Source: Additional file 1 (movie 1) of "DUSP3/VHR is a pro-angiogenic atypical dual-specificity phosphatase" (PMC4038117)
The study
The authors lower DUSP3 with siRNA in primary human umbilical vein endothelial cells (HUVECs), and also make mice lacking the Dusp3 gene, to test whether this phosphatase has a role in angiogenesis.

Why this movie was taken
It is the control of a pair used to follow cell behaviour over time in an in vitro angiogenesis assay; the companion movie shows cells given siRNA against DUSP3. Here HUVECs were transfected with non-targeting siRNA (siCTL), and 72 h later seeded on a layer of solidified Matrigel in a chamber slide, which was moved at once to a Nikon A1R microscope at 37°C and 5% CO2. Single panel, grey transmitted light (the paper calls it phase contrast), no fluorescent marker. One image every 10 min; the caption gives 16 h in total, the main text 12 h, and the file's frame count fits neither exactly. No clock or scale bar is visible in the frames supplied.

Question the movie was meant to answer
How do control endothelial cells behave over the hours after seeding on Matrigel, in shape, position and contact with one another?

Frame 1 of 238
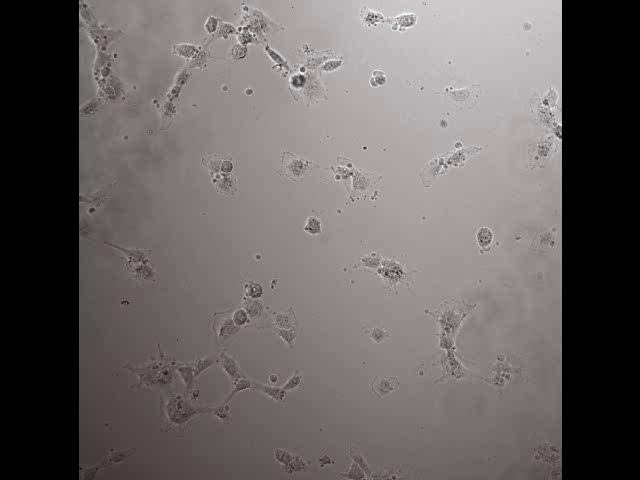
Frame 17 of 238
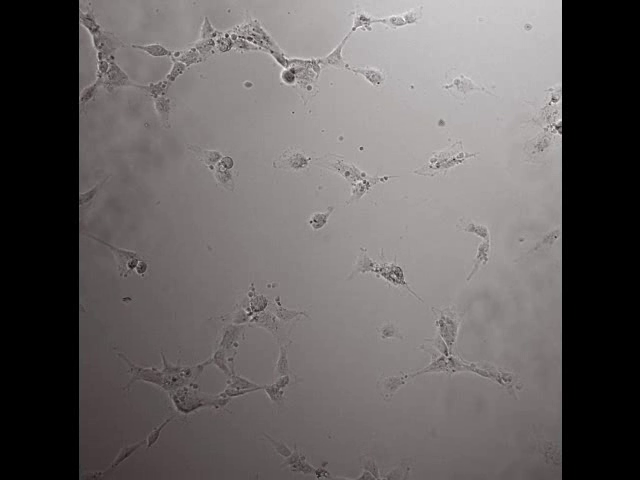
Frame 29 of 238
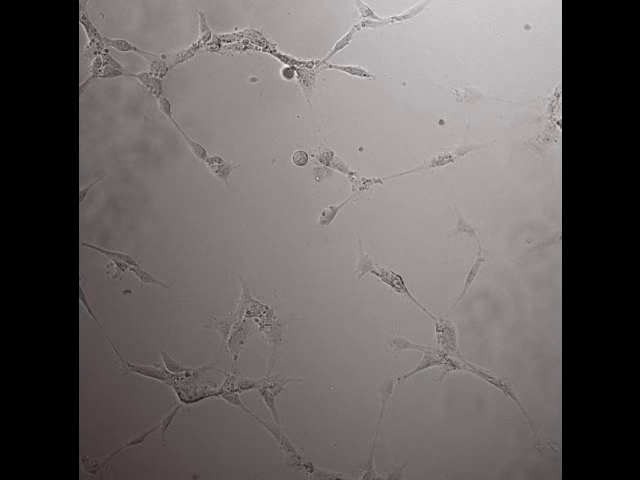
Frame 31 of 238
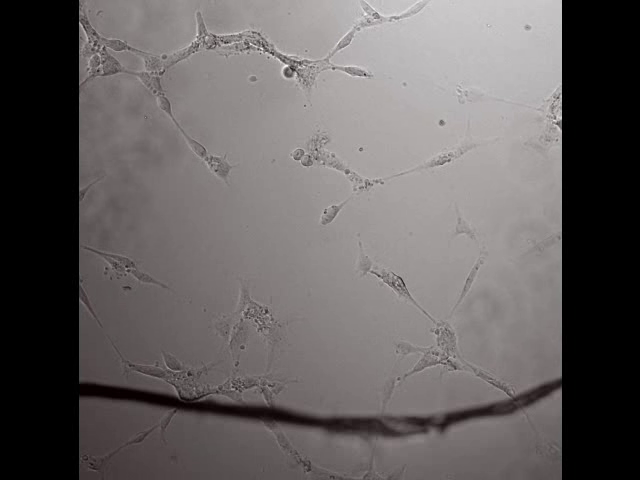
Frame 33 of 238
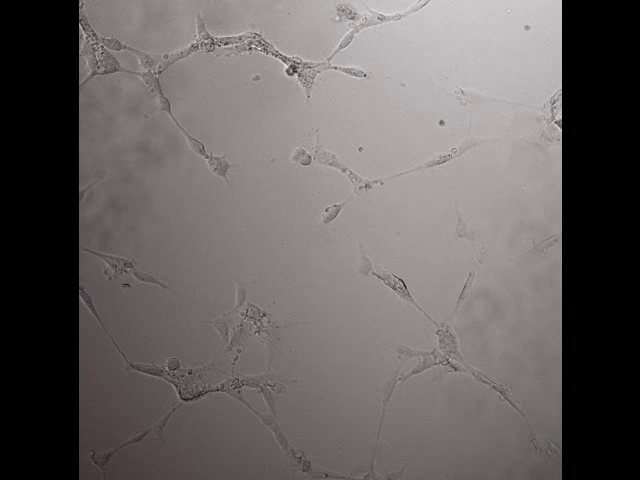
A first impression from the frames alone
Specks on bare gel appear to shift in different directions, a possible readout of gel strain. Seen, by eye on the contact sheets: the top-right speck moves gradually toward the middle of the field, the left speck appears to move slightly the opposite way, and the speck by the fan-shaped cell moves down and slightly inward mainly after about 120. Stage drift moves everything equally, so opposing displacements would imply the gel is being drawn inward. Known: endothelial traction deforms soft gels. Inference: part of the apparent cell movement, mesh collapse and late approach of cords may be matrix transport rather than migration. The shifts are small, and the specks may not be embedded in the gel.

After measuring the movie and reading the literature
Cells and their soft gel move together
Specks on bare gel move in different directions together with the faint gel texture around them, showing that the gel shifts locally as blood-vessel cells build a network on it, something other groups have already shown for these cells on this gel.

What could not be tested comes first. No beads, cell-free gel or contractility block was filmed, so traction as cause is inferred. A count of specks moving toward the nearest cell mass gave 12 of 17 in this movie and 9 of 17 in the companion, so the idea that the bare gel as a whole is drawn inward is not supported.

The observation itself is right and larger than reported. The file holds 96 distinct images, each repeated, covering 16 h. All three named specks shift, in different directions: the top-right 22 px left and 8 up, the left 14 right and 38 up, the one by the fan-shaped cell 8 left and 9 down, mostly late. Tracking noise is about 0.2 px. Out-of-focus mottle moves at most about 2 px on the left. Stage drift cannot give opposing paths.

Specks behave mainly as gel markers. Faint gel texture beside them, measured without the speck, moves with 15 of 16 specks here and 17 of 17 in the siDUSP3 movie. Frame-wide jitter had inflated this: in the main movie the raw value was only modestly above a strict null (p=0.03). After removing jitter the correlations are 0.27 and 0.54, with 15 of 16 and 16 of 17 specks positive and no null swap reaching them. Slopes are low (0.18 and 0.43), and three specks have summed motion their surrounding gel does not share, so some may be loose or pushed.

Gel and nearby cells move together at 20 of 20 time points in both movies, in windows that share no pixels, and this fades by about 150 px. Early flow right beside cells is on average toward them, but later and farther flow is weak, reversed or sideways. The gel shares only about 0.12-0.21 of neighbouring cell displacement. Matrix transport is therefore a part of cord movement, and most cell motion is not shared by the adjacent gel; gel under cells was not measured.

Most large shifts are kept: 6 of 8 and 13 of 14 specks end near their largest excursion, and the left speck stays while its cord withdraws. That suits lasting deformation but does not separate it from strain still held.

The source paper plots tube length and intersections, and no passage found mentions gel movement. The phenomenon is established: PMC6834294 tracked gel features and described cell-gel co-movement, including HUVEC, and PMC6327038 used embedded beads under HUVEC on Matrigel. This is an ordinary, useful caution for cell tracking in this assay. What is new is only its measurement in these two movies.

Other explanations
Stage drift alone: rejected, about 1%; shifts are opposed. Frame-wide jitter is real, though, and inflated the raw speck-gel agreement in the main movie; the agreement survives its removal.
Whole-gel swelling, slumping or focus drift as main cause: about 7%. It predicts one field-wide pattern; correlation vanishes beyond about 120 px and gel follows local cell motion at 20 of 20 times. No cell-free gel was filmed to exclude a contribution.
Loose debris moved by medium or pushed by cells: about 5% as the general explanation; gel texture moves with 15 of 16 and 16 of 17 specks. It remains possible for single specks: companion 50 and 54, main 74, and the fan and left specks that lie by cells at some time.
Compression or tracking error: about 2%. Named specks are visible by eye and planted shifts are recovered. Compression and static mottle may explain part of the low slopes; this was not tested.
Cell migration without gel transport: cannot move bare gel, but accounts for most cell motion, since neighbouring gel shares only 0.12-0.21 of it.

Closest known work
Nearest: PMC6834294 (PLoS Comput Biol 2019; opened, passages read). Phase-contrast time-lapse of several cell types on Matrigel; recognisable gel features are tracked and show co-movement of cells and local ECM as holes enlarge, and S5 Movie says this for HUVEC. Same phenomenon and same label-free readout. Differs: cell density and no siRNA.
PMC6327038 (Sci Rep 2019; opened, passages read): HUVEC on Matrigel with embedded fluorescent beads; matrix is recruited under the network, with limited recovery after lysis. This is the bead test the first reader proposed. Its actomyosin inhibitors were used on DexMA fibres.
PMC4133044 (PLoS Comput Biol 2014; opened, passages read): model and background on traction-driven networks; lists Vernon 1992 on reorganisation of basement membrane matrices by traction (title seen, not opened).
PMC10721650 (abstract only): hydrogel plasticity and endothelial outgrowth.
Left as new: only that it is measurable in these two DUSP3 movies. No DUSP3 paper on gel deformation was found.

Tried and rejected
Bare-gel flow before mottle exclusion: left and lower-right regions read near zero, so they were left out of later gel statistics. First speck-gel test (0.36 and 0.64): its diagonal windows came within about 4 px of the speck and its permutation ignored frame-wide motion; replaced by checks. Per-speck inward direction: unweighted cosine 0.26 and -0.06, counts 12/17 and 9/17; claim of general inward pull dropped. No gel recoil tied to a named cord break was tested. Amplitude difference between movies is not read as a DUSP3 effect.

